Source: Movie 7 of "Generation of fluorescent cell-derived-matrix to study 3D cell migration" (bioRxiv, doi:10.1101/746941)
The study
The authors describe how to make a thin, soft matrix in culture. NIH3T3 mouse fibroblasts secrete matrix proteins for 8-9 days on a gelatin-coated coverslip and are then lysed, leaving the cell-derived matrix (CDM). The fibronectin in it is fluorescent, so the mesh can be imaged together with new cells placed on it.

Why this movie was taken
It follows an NIH3T3 fibroblast freshly detached with trypsin, resuspended in L-15 medium and added to the CDM under the microscope. Top panel: bright field, showing the cell. Bottom panel: fibronectin fluorescence in greyscale, showing the matrix mesh in the same field. The paper describes two ways of labelling fibronectin (rhodamine-labelled protein added to the medium, or Ypet-fibronectin secreted by the matrix-producing cells); which was used here is not stated. The printed clock is in mm:ss and runs from 00:00 to 24:00, with 17 frames, so about 1.5 min apart if evenly spaced. Scale bar 25 µm.

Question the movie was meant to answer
How do a newly added fibroblast and the fibronectin mesh around it behave over the first minutes of observation?

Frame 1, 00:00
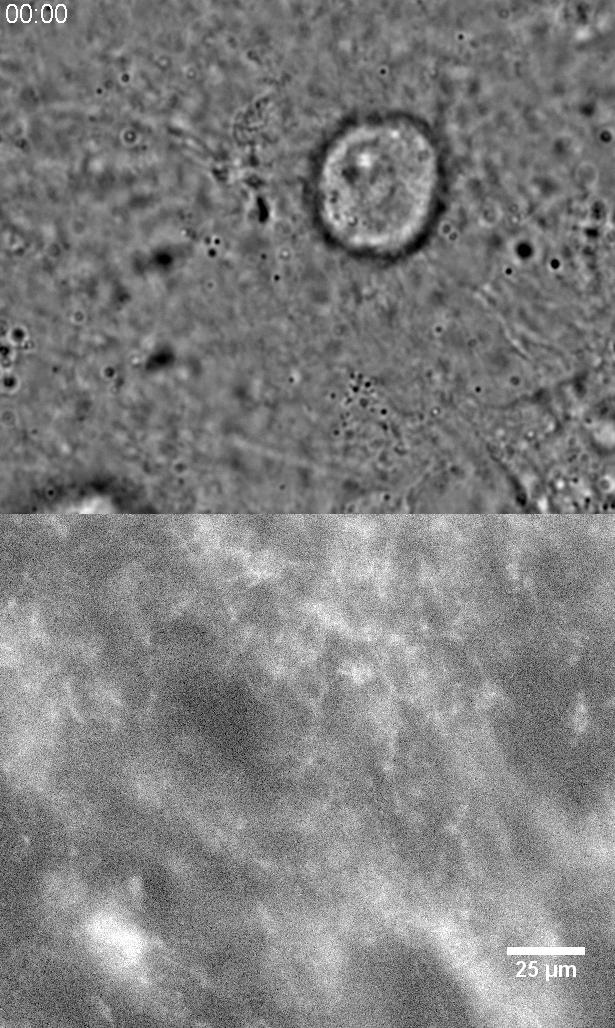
The system is a living fibroblast placed on a matrix that other fibroblasts built and left behind. NIH3T3 cells secrete fibronectin dimers and, in known biology, pull on them through α5β1 integrin and actomyosin to stretch and assemble them into fibrils; lysis then removes the builders and leaves a soft mesh. Trypsin has cut the new cell's old adhesions and probably clipped some surface proteins, so it must bind fibronectin with integrins, link them to actin and push out its edge. The movie asks how quickly it does so, and whether the mesh yields as the cell pulls.

At clock zero the fibroblast is still rounded, with a smooth, near-circular outline, a thick refractile rim and no lamellipodium or process that I can see. It measures roughly 35–40 µm by the scale bar, large for a suspended 3T3 cell, so it may have begun to flatten. A second cell probably lies at the lower edge. The small granules scattered around are probably remnants of the lysed cells.

The fibronectin is an uneven mesh of hazy patches and fine fibrils, with one dense clump away from the cell. Fibrils beneath the cell show no clear convergence toward it, so there is no sign of traction yet; this frame is the baseline.

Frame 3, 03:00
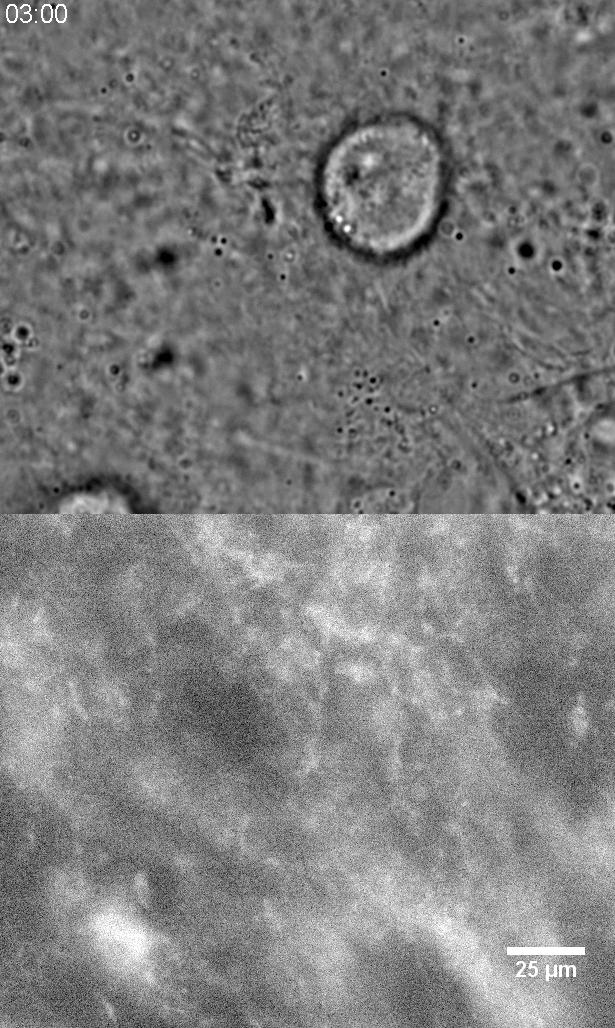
The fibroblast is still round, yet it already seems to be pulling on its matrix. Three minutes on, it keeps the same diameter and a smooth thick rim, with no visible lamellipodium or filopodia. Integrins on its underside can bind fibronectin while cortical actomyosin tension holds the body round. In other work fibroblasts strengthen adhesion to fibrillar fibronectin within seconds, using actin polymerisation and myosin II (PMC10460904), so early traction is plausible; bright field cannot show the contacts.

The matrix shows the response. Fibronectin and the granules lodged in it shift by different amounts around the cell: averaged over all sides, matrix roughly 30–65 µm from its centre has moved inward by about 0.7–0.8 µm, and the field around the cell has contracted by about 2% in area. A uniform stage drift cannot do that. The cell itself moves only about 0.7 µm, so it gathers mesh rather than migrating.

Granules near one side of the cell rearrange, and two bright ones stand out by 03:00, probably vesicles or lipid droplets moving or coming into focus. The refractile body at the lower edge now looks more clearly like a second rounded cell.

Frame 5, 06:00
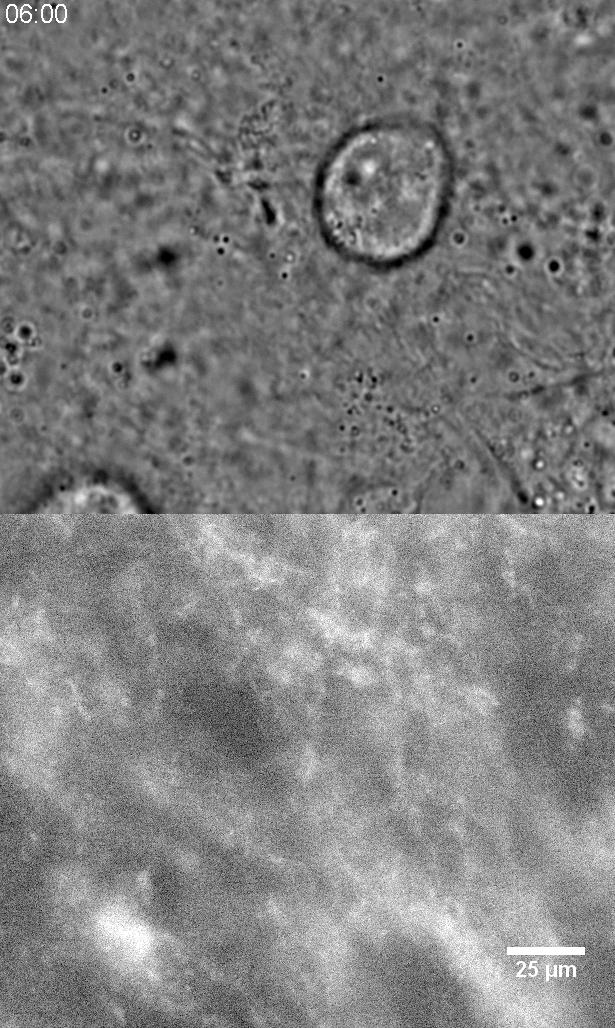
The fibroblast is beginning to lose its rounded shape, probably because contacts with the matrix now resist cortical tension on some sides more than others. By 04:30 the smooth circle has become a blunt oval with a flattened upper margin and a shallow shoulder. At 06:00 it keeps this shape, and its dark rim is thinner, which suggests a lower profile, though a focus change could contribute. The cell has shifted little more than 1 µm, with no visible lamellipodium, so this is adjustment rather than migration.

The pull on the mesh grows as the shape changes. Matrix around the cell has now come inward by about 1.3–1.6 µm on average since the start, with the largest movement, about 3 µm, below the cell. The fibronectin patch just outside one flank also comes about 1.5 µm toward it. Beneath the cell, by contrast, fibronectin features begin to separate, so the mesh is compacted around the fibroblast while it starts to open under it. Actomyosin pulling through integrins is the likely cause; the weight and shape of a settling body could help part the fibres.

The two bright granules turn into darker specks by 04:30, favouring movement through focus. The second cell occupies more of the field edge, by spreading or shifting inward.

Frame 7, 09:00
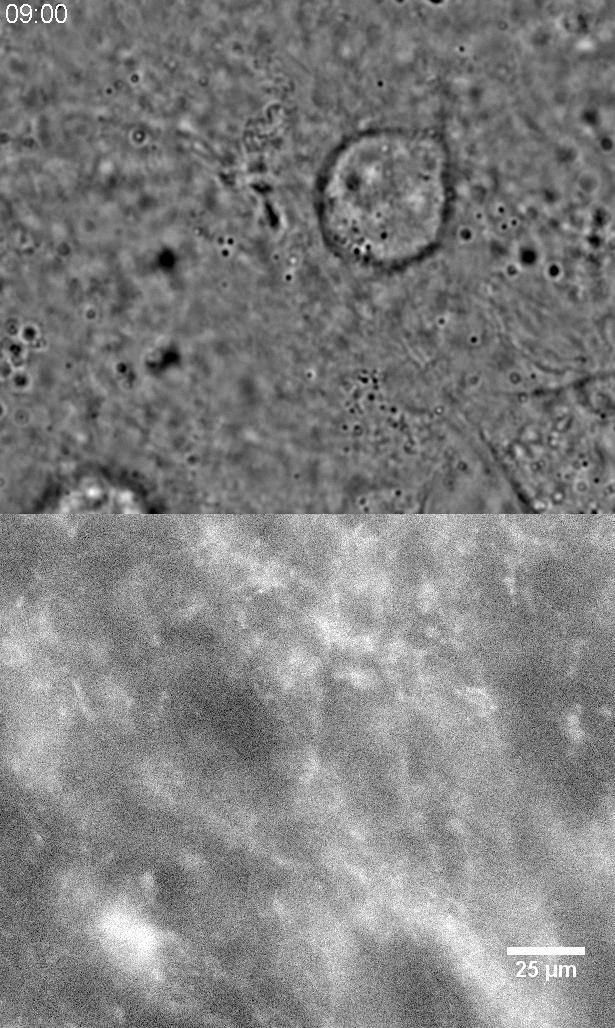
The fibroblast is losing its rounded form more clearly, and one part of its edge now behaves as if anchored. By 09:00 the upper margin and one side have straightened and meet in a sharp corner, where a round outline would be expected if cortical tension alone set the shape. A faint line runs outward from this corner. It was already dimly there at the start, before the corner existed, so it is more likely a matrix fibre the cell has gripped than a filopodium.

The rim loses contrast faster than in the earlier intervals, and small dark granules sharpen near the opposite margin. Both fit a cell sinking toward the mesh as adhesions form, with a focus change as a possible contributor. The footprint has not widened, so this is reshaping rather than lamellipodial spreading.

The mesh continues to converge, more slowly: surrounding fibronectin and granules are now about 1.7–2 µm nearer the cell than at the start, and on the side below it about 4 µm. The bright patch beside one flank holds its new position. Fibronectin beneath the cell, at first brighter than its surroundings, has fallen to about the same level, as expected if fibres are being parted or displaced there.

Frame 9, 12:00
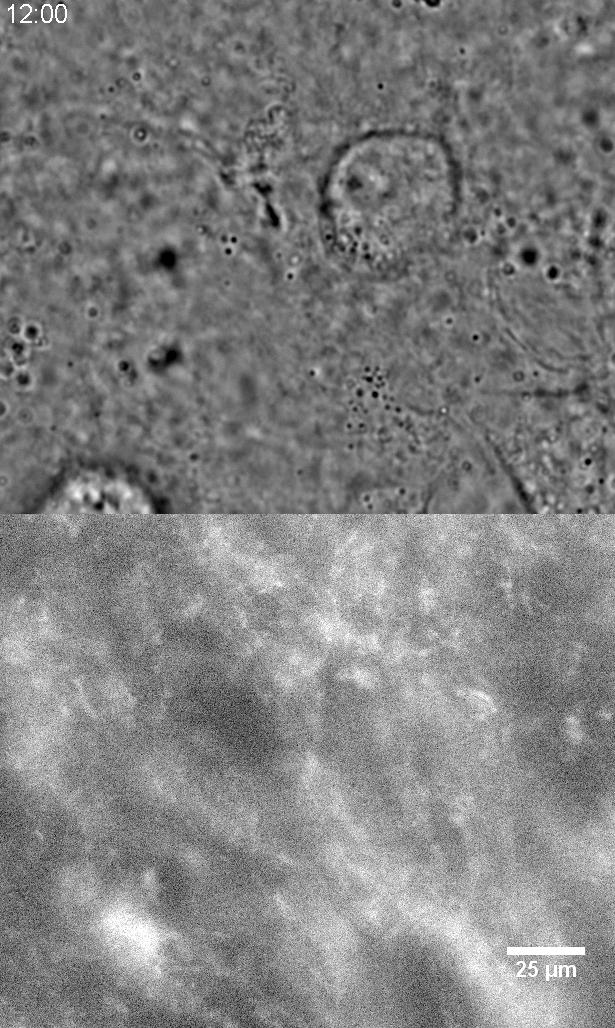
The fibroblast now appears to be thinning on one side, as expected when adhesion begins to win over the cortical tension that kept it round. The lower margin, away from the corner noted earlier, weakens by 10:30 and by 12:00 fades almost into the matrix, while the upper rim stays dark and defined. A thin edge bends little light, so the cell has probably flattened there, perhaps with Arp2/3-driven actin pushing membrane over new integrin contacts. A tilt, a focus change or partial sinking into the mesh could also soften it, and no clear lamellipodium can be traced. The corner is blunter by 12:00, so the hold there has probably eased, and this side bulges outward by only 1–2 µm.

The matrix is changing with the cell. Fibronectin and granules around it have now come inward by about 2–2.4 µm on average, and by about 5 µm below it. Under the cell the fibronectin features keep moving apart, and the area is now dimmer and smoother than its surroundings, with a border appearing along the flank opposite the bulge. The fibroblast is therefore probably opening a gap in the mesh and beginning to enter it, by pulling fibres aside, pressing between them, or both.

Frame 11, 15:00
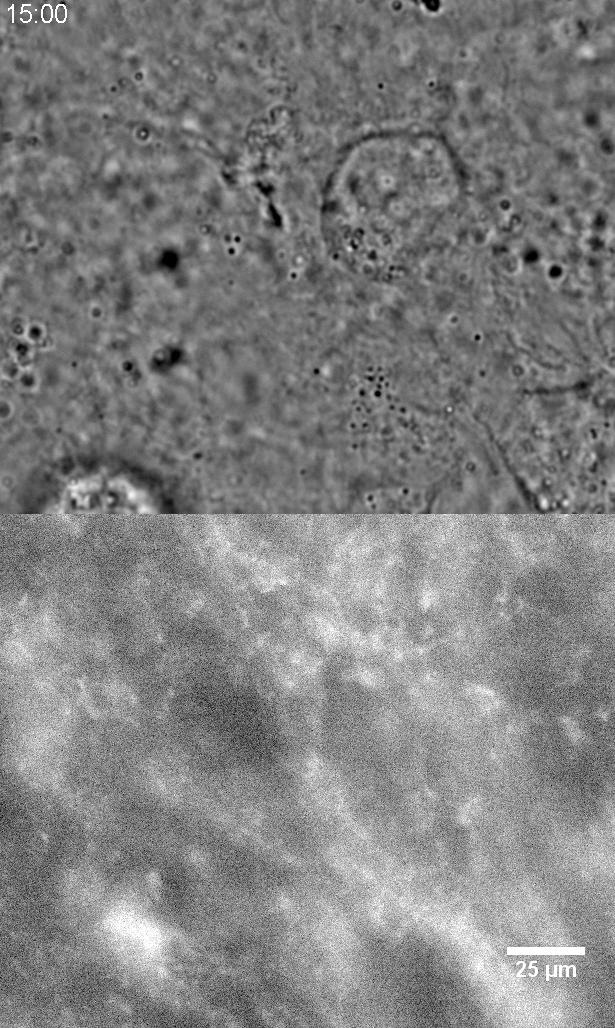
The fibroblast is now spreading unevenly while the gap beneath it deepens. By 13:30 the rim of the flank that bulged earlier has weakened, and by 15:00 this flank slants outward, about 2–3 µm farther than before. The lower part of the flank fades into the matrix, as a thinning edge would, probably because actin polymerisation is advancing membrane over new integrin contacts. The opposite side moves out little, if at all.

The rest of the rim also loses contrast, and the granules near the lower margin separate, consistent with the cell body flattening or sinking among the fibres. Because the neighbour at the field's lower edge keeps its thick refractile rim, a focus change alone is a less likely explanation.

The surrounding mesh continues to contract toward the cell, to about 2.2–2.7 µm on average. The near matrix behaves differently on the advancing side: granules just outside that flank move outward by under 1 µm while fibronectin farther out still comes in, so the material between is compacted. Fibronectin beneath the cell grows dimmer and loses more of its texture, while the matrix around it keeps its own. The fibroblast appears to push nearby fibres aside while hauling in the mesh beyond.

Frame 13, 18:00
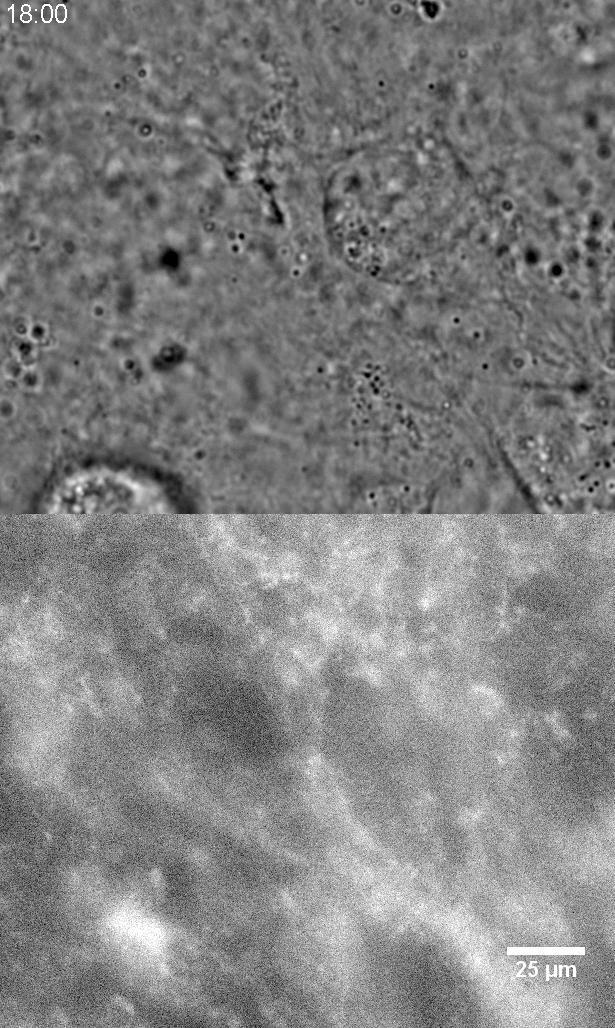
The fibroblast is moving from lopsided adhesion to clearer polarised spreading, inside a mesh that it is opening. Its once-dark upper rim breaks up at 16:30 and has nearly vanished by 18:00, while the flank that slanted outward fades into the matrix, leaving only a faint oblique line near the upper shoulder. The opposite rim remains distinct and barely moves. Actin-driven membrane is probably thinning the cell on the advancing side, while cortical tension still holds the other side round. The lower margin is sharper again, so the fading I read there as thinning was probably partly focus or tilt.

The neighbour's leading edge stays in place and keeps its thick refractile rim, so it is not spreading.

The fibronectin now shows a clear dark gap under the cell, bounded on the stationary side by a band of brighter matrix that follows the cell's rim. Around it the mesh keeps contracting, to about 2.5–2.9 µm inward on average, most strongly below the cell and beyond the spreading flank, where patches move 1–2 µm in this interval. Pulled fibres piling up around an entering cell would give this pattern. Because texture outside the gap is unchanged, general defocus does not explain it, though fibres pushed out of the focal plane could contribute.

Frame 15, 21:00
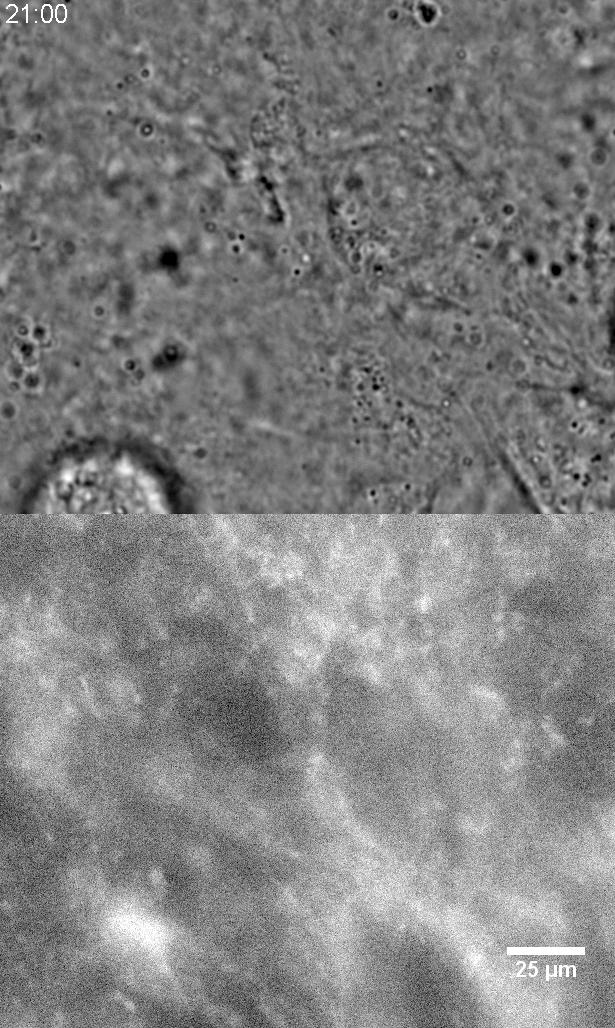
The fibroblast is losing the last of its rounded profile, as expected when adhesion and protrusion outcompete cortical tension. The rim that had held firm opposite the spreading flank is still visible at 19:30, but by 21:00 it is thin and broken without moving outward, so flattening has probably reached this side too. Granules beside it become less distinct. From 19:30 a faint oblique line develops several micrometres beyond the lower margin, toward the advancing side. It could be a new actin-driven edge, but a membrane fold or matrix fibre coming into focus is also possible, so I cannot measure the new footprint.

The neighbour moves about 5–6 µm farther into the field with its thick refractile rim intact, still behaving as a loosely held, unspread cell. The mesh near it moves the same way but much less, so carriage on the matrix explains only part of this.

The fibronectin gap under the cell persists with a sharp border on the stationary side. The mesh below continues to be compacted, while its edge nearest the cell is displaced outward by about 1 µm. Beyond the spreading flank fibronectin moves about 1–2 µm, partly along the cell's side and partly toward it. The average inward pull grows only slightly, so the mesh may be stiffening or the cell's traction levelling off.

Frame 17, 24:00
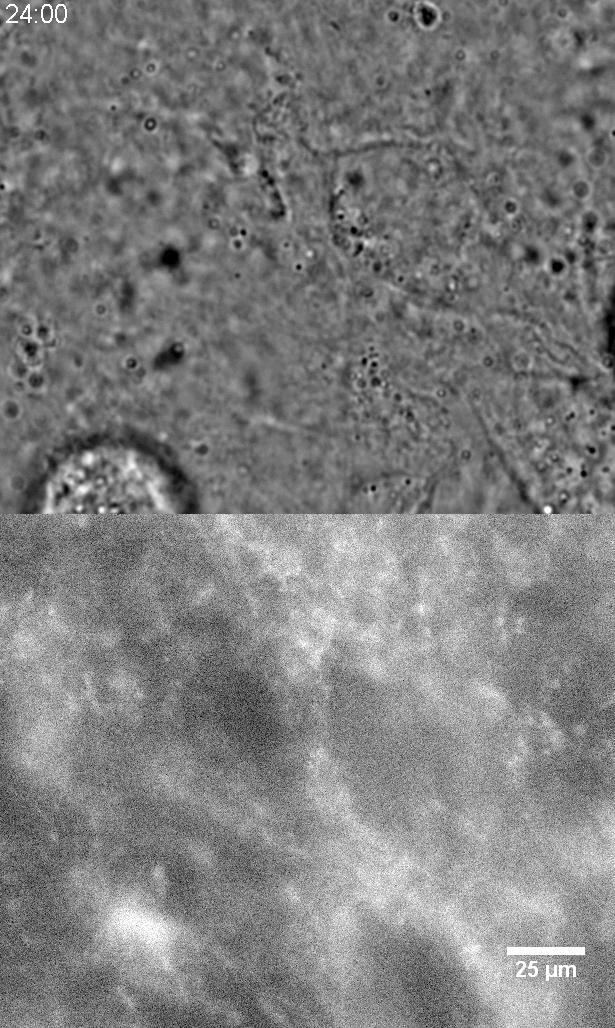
The fibroblast has changed from a thick, rounded body on top of the mesh into a low-contrast, angular cell set in a gap within it. By 24:00 its upper margin is a thin, nearly straight line ending in a corner, from which a faint strand continues outward. Probably actomyosin is pulling the edge taut between integrin-held sites, although an aligned matrix fibre could contribute. The oblique line beyond the lower margin becomes longer and more continuous, strengthening its reading as a spread edge, but the far side cannot be traced. The rim opposite the spreading flank is crisp again and has not advanced, so part of its fading at 21:00 was focus.

The border of the fibronectin gap lies along that stationary rim and its upper corner, so the hole in the mesh matches the cell. The surrounding matrix has come inward by about 3–3.4 µm on average since the start and by 4–7 µm in places, shrinking the field around the cell by roughly 11% in area. Within 24 minutes this fibroblast has strongly remodelled its matrix, probably by integrin-transmitted traction together with pushing fibres aside. Degradation is neither shown nor needed.

The neighbour moves 1–2 µm farther in and its granules rearrange, but it remains thick-rimmed and unspread: attachment timing differs between cells.

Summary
A fibroblast spreads when integrins bind fibronectin, link it to actin, and let protrusion and adhesion overcome the cortical actomyosin tension that holds a detached cell round. That mechanism comes from other work; the movie shows only cell shape and matrix. From 00:00 to 03:00 the cell stayed round, about 40 µm across. By 06:00 it was a blunt oval, and around 09:00–12:00 its outline became angular and its rim faded. At 15:00–18:00 one flank slanted outward and much of the refractile rim disappeared, while the opposite side stayed nearly in place. By 24:00 the cell was low in contrast and angular, with a taut upper margin. A neighbour shifted inward but stayed thick-rimmed.

The mesh responded from the first minutes. Fibronectin and the granules in it converged on the cell region: about 0.8 µm on average by 03:00, about 1.5 µm by 06:00 and 3–3.4 µm by 24:00, with about 11% loss of area around the cell. Beneath the cell the fibres moved apart, and a dim, smooth gap opened from about 09:00–12:00 and was clear by 18:00. The fibroblast is entering the matrix, not merely flattening on it.

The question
The movie answers well in outline. The cell stays round for a few minutes, then reshapes and spreads asymmetrically, moving only about 3 µm. The mesh is drawn inward from tens of micrometres away before the cell visibly spreads, fastest in the first 6 minutes, and opens beneath it. Two independent signals, granules and fibronectin, agree, and stage drift cannot produce contraction.

What is not settled is the mechanism. Actomyosin traction probably draws the mesh in, but nothing here reports myosin or integrins. The gap could come from fibres pulled aside, pushed aside or pressed out of the focal plane. The convergence is not perfectly centred on the cell, especially after 12:00, so another cell near the field's edge may also pull. The final footprint cannot be measured because the thin edges fade. The clock starts with observation, so the time since first contact is unknown.

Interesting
1. Mesh contraction is already present at 03:00, while the cell is still round. On fibronectin-coated pillars, spreading fibroblasts exert little force until a late phase at about 20 minutes (PMC2581916); a soft, fibrillar mesh may yield to small early forces, or earlier contact may have gone unseen. Confidence in the contraction is high, in its cause moderate. Blebbistatin added before landing, with landing times recorded, would test it.

2. A gap opens in the fibronectin under the cell, its border following the stationary flank (12:00–24:00), while matrix around it is compacted. Confidence in the gap is high. Confocal stacks would show whether fibres are parted, pressed down or lifted around the cell; a protease inhibitor would test degradation.

3. Dark granules remain near the stationary flank while the other side spreads (12:00–24:00), and on the spreading side nearby granules in the matrix are pushed slightly outward. Organelle exclusion from a thin lamella may mark early front–rear polarity. I am moderately sure of the asymmetry, less of its meaning. Labelling organelles, centrosome and actin, then following later migration, would test whether it predicts direction.

